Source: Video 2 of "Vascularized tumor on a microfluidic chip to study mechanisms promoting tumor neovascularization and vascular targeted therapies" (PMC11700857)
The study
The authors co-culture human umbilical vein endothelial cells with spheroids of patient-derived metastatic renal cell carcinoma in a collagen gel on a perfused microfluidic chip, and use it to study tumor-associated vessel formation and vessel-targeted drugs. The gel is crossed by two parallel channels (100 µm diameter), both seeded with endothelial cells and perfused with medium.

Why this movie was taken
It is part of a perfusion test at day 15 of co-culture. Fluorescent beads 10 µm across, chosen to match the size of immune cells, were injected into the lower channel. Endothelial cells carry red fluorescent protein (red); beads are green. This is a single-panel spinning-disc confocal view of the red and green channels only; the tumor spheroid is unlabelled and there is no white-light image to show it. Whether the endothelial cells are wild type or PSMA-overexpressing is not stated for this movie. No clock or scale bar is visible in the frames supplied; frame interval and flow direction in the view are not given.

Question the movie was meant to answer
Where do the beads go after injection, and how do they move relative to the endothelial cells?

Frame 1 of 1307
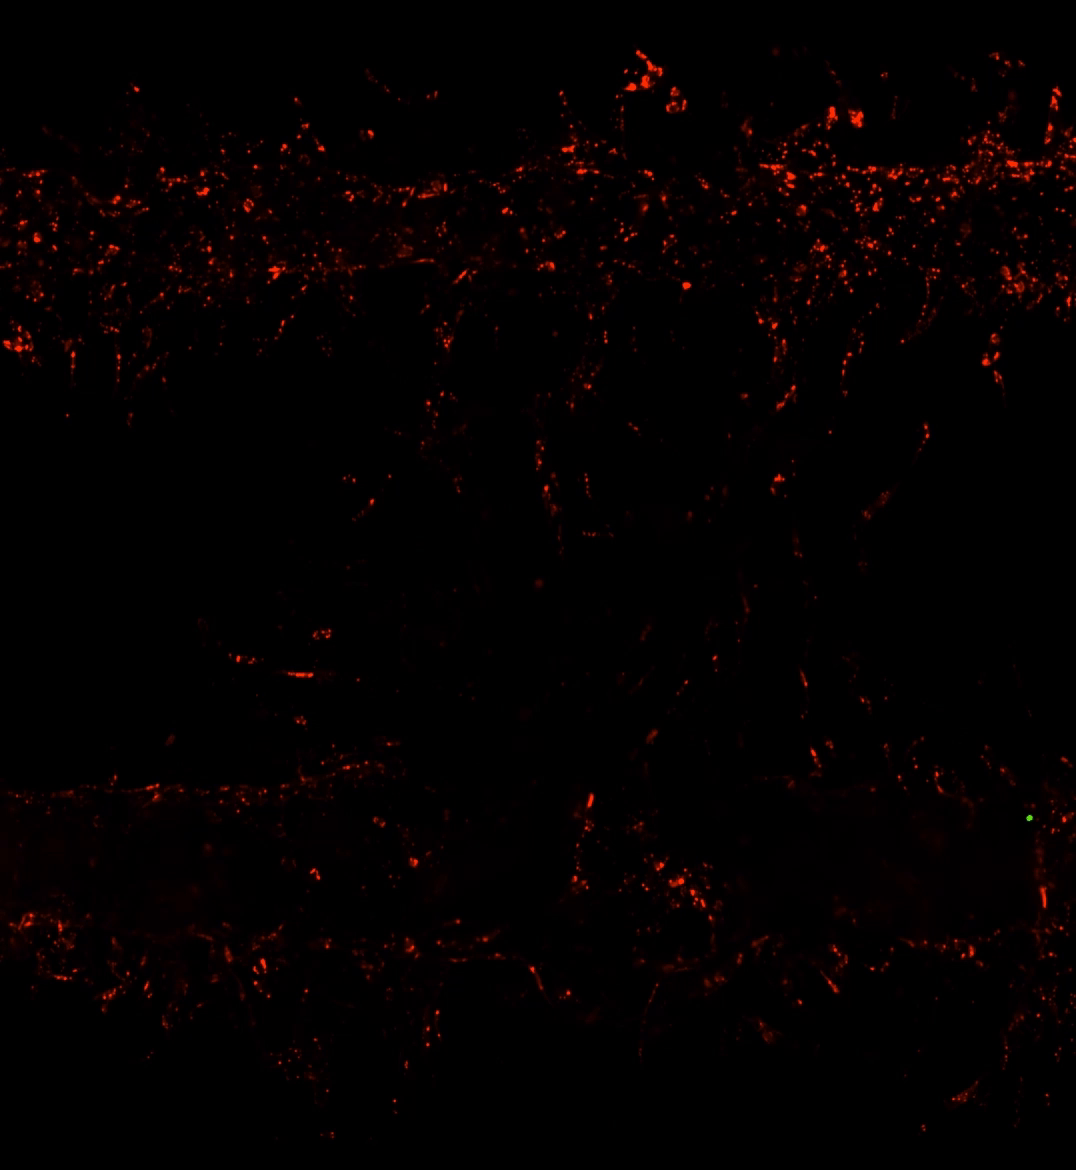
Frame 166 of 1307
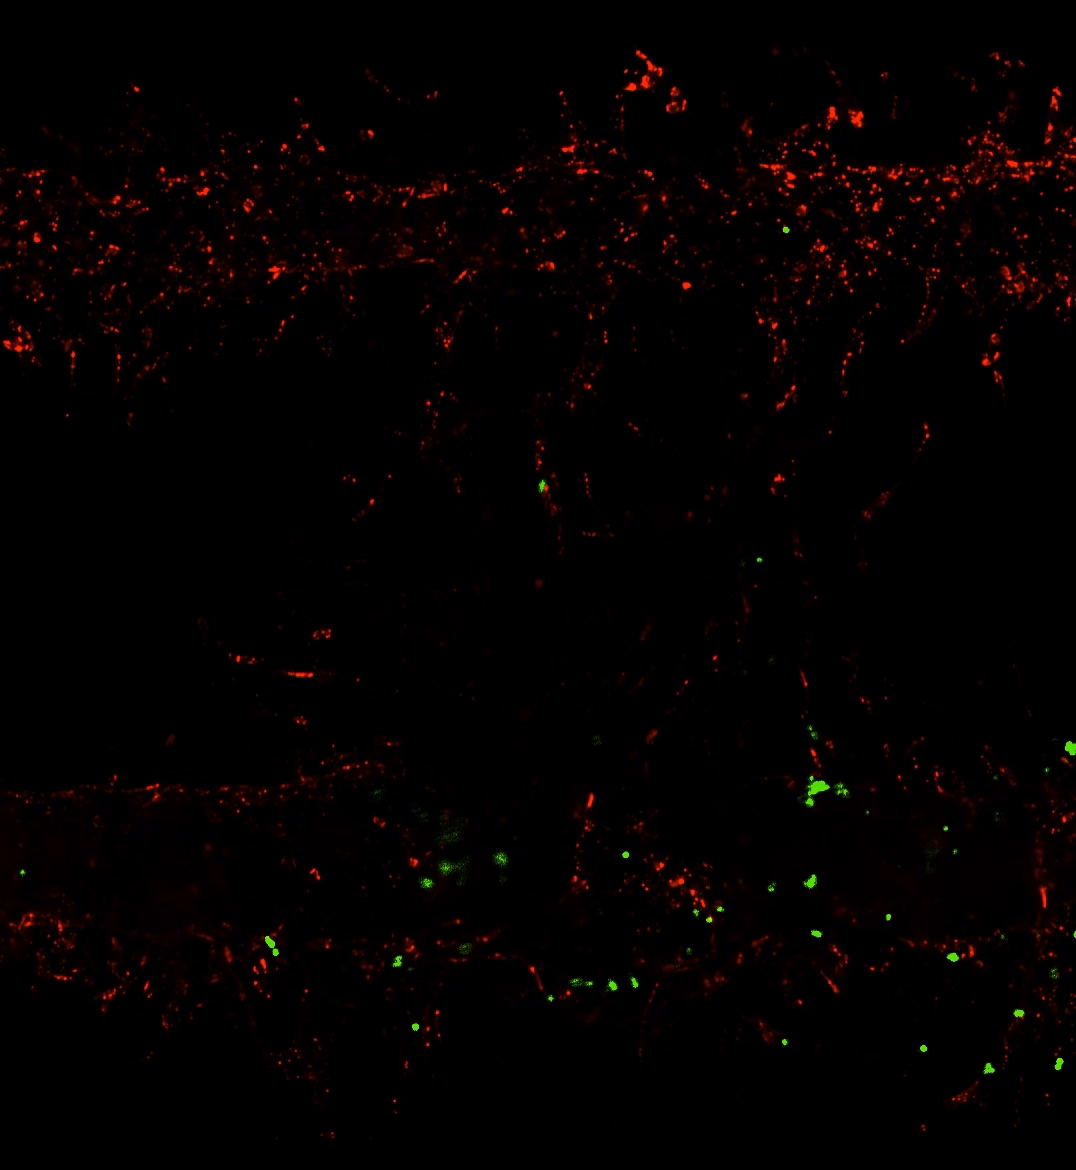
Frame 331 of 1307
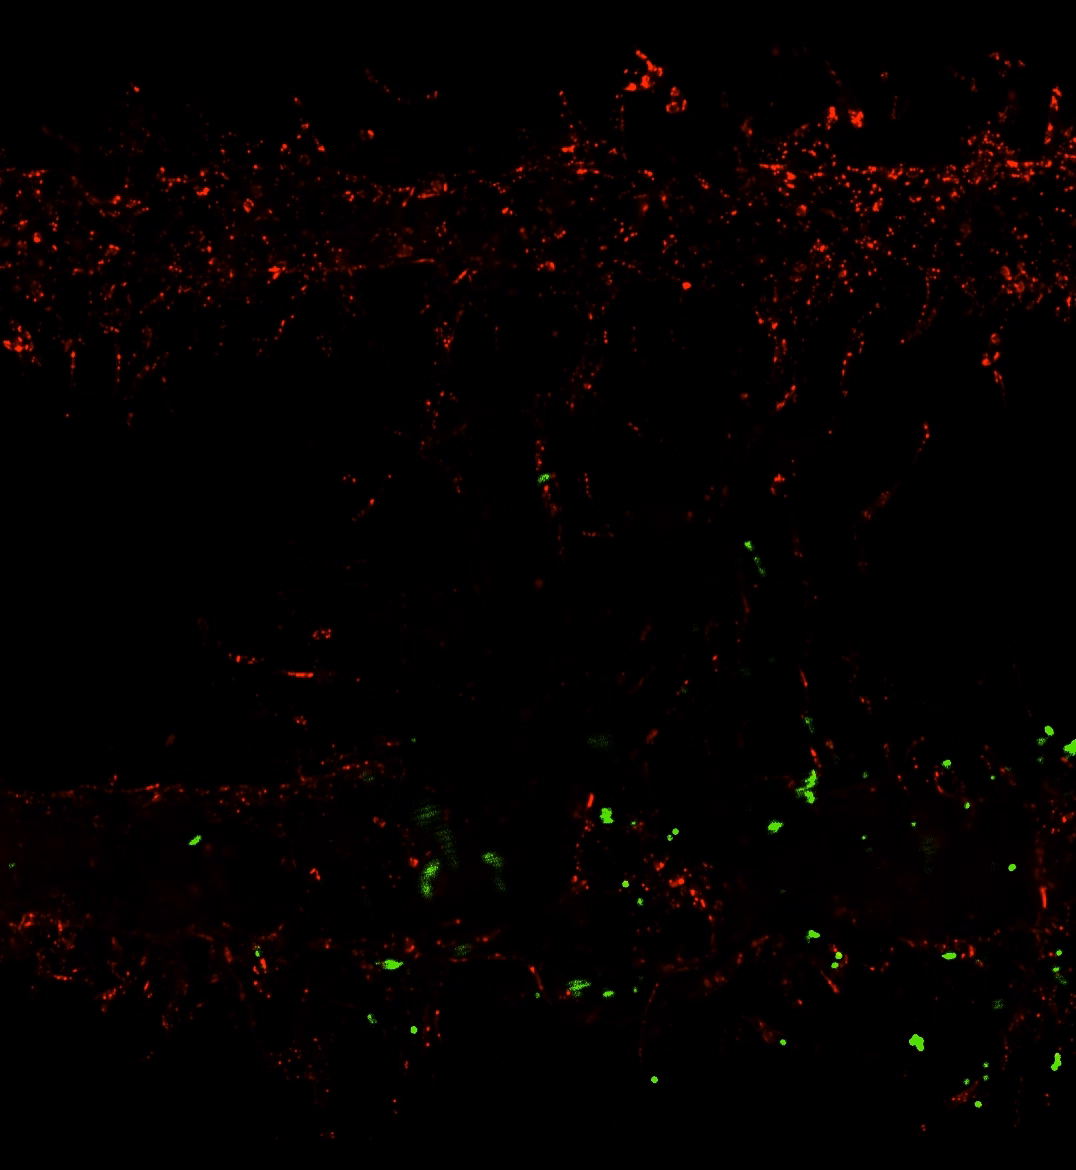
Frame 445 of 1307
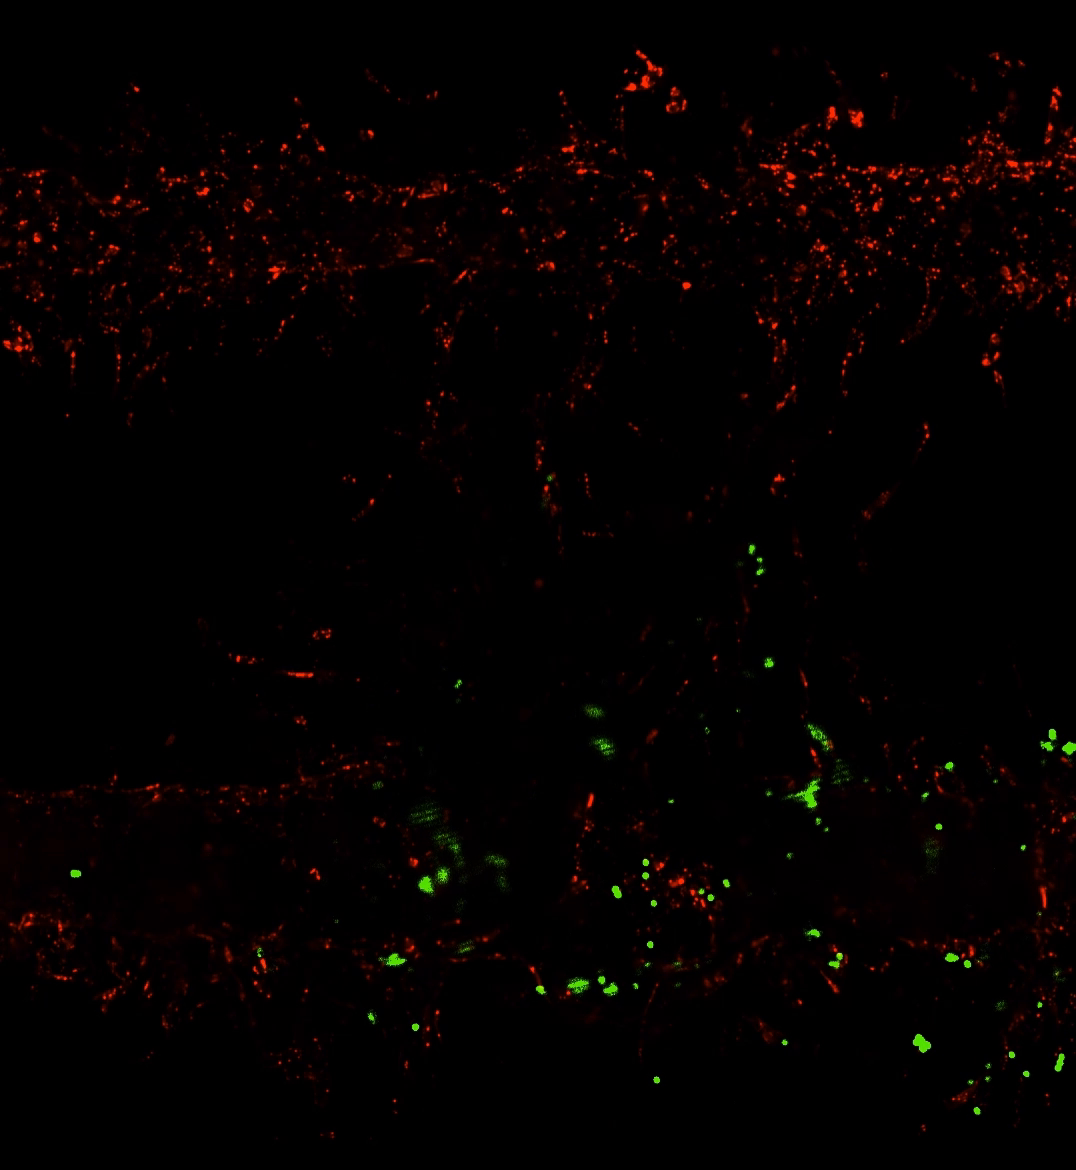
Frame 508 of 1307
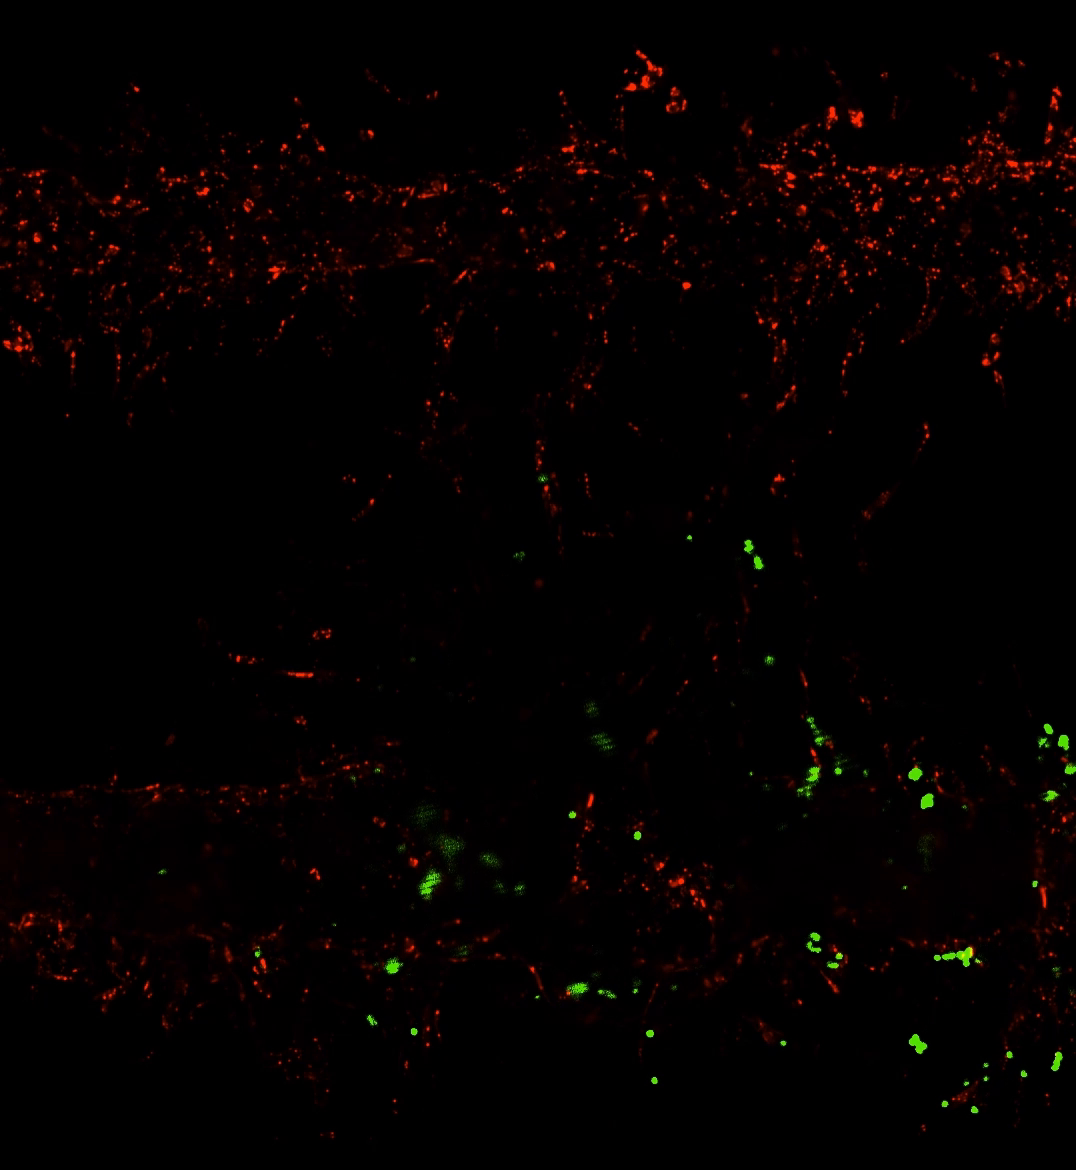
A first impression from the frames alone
Tumor-side perfusion may be fastest at the start and then slow as beads clog it. Two single beads reach distant sites in the tumor's outline by about frame 20, one near its upper margin beside an endothelial chain. Later beads in the tumor's outline creep (about 90 µm in 30 frames at 688–721). If the early beads came from the lower channel, they crossed a much longer distance in fewer frames, so at least one route was then far faster. Sprout-foot and tumor-edge deposits build up only afterwards. The inference is that the beads embolise the branches they are meant to test, so late frames would understate perfusion. Different routes, or early entry from outside the view, could also explain the contrast.

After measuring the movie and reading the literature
No proof that beads clogged the tumor vessels
Two beads lie deep in the tumor outline almost at once and beads pile up later, but a slow late bead took a different path in the opposite direction, and other late beads move quickly, so the movie cannot show whether the beads slowed flow by clogging the vessels.

The question is whether the tumor-side vessels carried beads fastest at the start and then slowed because beads plugged them. The tests that would decide this, early bead speed and dye flow before and after loading, cannot be run on this movie.

The observation holds. Two of two early beads appear deep in the tumor outline by frame 19, each absent one acquired image earlier. Neither has a transit image, so route and speed are unknown. The later bead does creep about 93 µm in 33 frames, and deposits grow throughout.

The comparison between them is unsafe. The creeping bead moves down toward the lower channel on the left, a different path and the opposite direction from the early bead that reached the upper margin. All 9 linked events on that left path run downward, with no change in speed over time (rho -0.07). Among 12 strictly directed tracks the trend is weak (rho -0.34, p 0.29), and the fastest of the 9 on the left side is the last, at frames 1237-1246. One bead, checked by eye, runs along nearly the creeper's path at frames 1084-1093 about four times faster than the creeper. Beads also appear deep late, two at frame 508 and one at 1132-1135. So slowing was not uniform or permanent.

Several measurements go the other way. In a wider left arc, 23 link groups slow with time (rho -0.45, p 0.03), though these include wobbling parked beads. Branch speed divided by channel speed falls on the narrow path (rho -0.76, n=8), resting partly on poor early channel estimates; stricter tracks show no fall (+0.14, n=6). Median directed speed is lower in the second half (3.9 against 6.7 px per image).

Pulsed flow was my first alternative. The main channel is indeed slow during two well-measured windows with slow left-path beads, and upper-channel beads come in bursts. But across passages branch speed does not rise with channel speed in any of three tests (rho 0.08, 0.15, -0.77). The channel linker misses the fastest flow, so this is weak evidence, but pulsed flow is not shown to be the cause either.

The paper already states that beads lodged around the spheroid, and Figs 3 and S9 show an upper-margin bead and growing deposits; speeds are pooled without an early-late comparison. Videos 1 and 3 are the same recording, so there is no replicate. That cell-size beads can block capillaries is known. What remains is a caution: in one chip, bead speed alone cannot separate clogging from route and changing flow.

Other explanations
1. Progressive embolisation lowers branch flow: ~0.25. For: growing deposits; the paper says beads lodge; wider-arc slowing (rho -0.45, p 0.03, n=23); ratio falling in 1 of 3 ratio tests; second-half median lower. Against: no trend on the narrow path or in 12 directed tracks; a late fast passage; deep arrivals late; bead A leaves after frame 82. Local plugging of individual pockets is compatible with everything seen.
2. Unsteady driving flow alone explains the slow beads: ~0.25. For: 2 of 2 well-measured slow-channel windows contain slow left-path beads. Against: no positive branch-channel correlation in 3 of 3 tests. Channel links cannot follow steps above 130 px, so this test is weak.
3. Early beads came through another depth or side, or were already in the chip: ~0.25 for at least one. No transit image; one focal plane. Fig. 3B puts entry at the right of the lower channel, so channel origin is likely but unproven.
4. Splice or dropped frames: ~0.05. No break in the frame-difference trace; movies align linearly.

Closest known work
Nearest: PMC11700857 (source, opened): same recording, lodging and growing deposits reported. Left over: only the untested early-late slowdown.
PMC10873332 (opened, passages): 0.5-4.8 µm beads through vascularised spheroids on chip at set flow rates, speed read as cross-section. Differs: smaller beads and controlled flow.
PMC5450329 (opened, passages): 15 µm inert beads deliberately obstruct mouse lung capillaries. Same principle; in vivo, not a perfusion assay.
PMC10905539 (opened, passages): microthrombi in a chip, 43% fully occlusive by dye. Shows that deposits need not stop flow; clots, not beads.
PMC9803713, PMC13186896 (search abstracts only): rigid-particle clogging, and deposition under oscillatory flow.

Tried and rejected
Extra time points from Videos 1 and 3: none found. Excess-pair displacement was too noisy. My earlier claim that pump pulses explain the slowing was withdrawn after checks gave no positive branch-channel correlation. The 796-805 'fast' passage was dropped: a check links 787-811 at only 4 px/step. The strict tracker of a check misses the real 1084-1093 passage, because the bead accelerates, so its 12 tracks are incomplete. The 14 'deep arrivals' of a check include wobble of bead B (5 of 14 lie within 15 px of its site) and onward movement of one bead (689,537 to 658,530), so their timing counts are not used. Deposit area measures accumulation, not conductance.

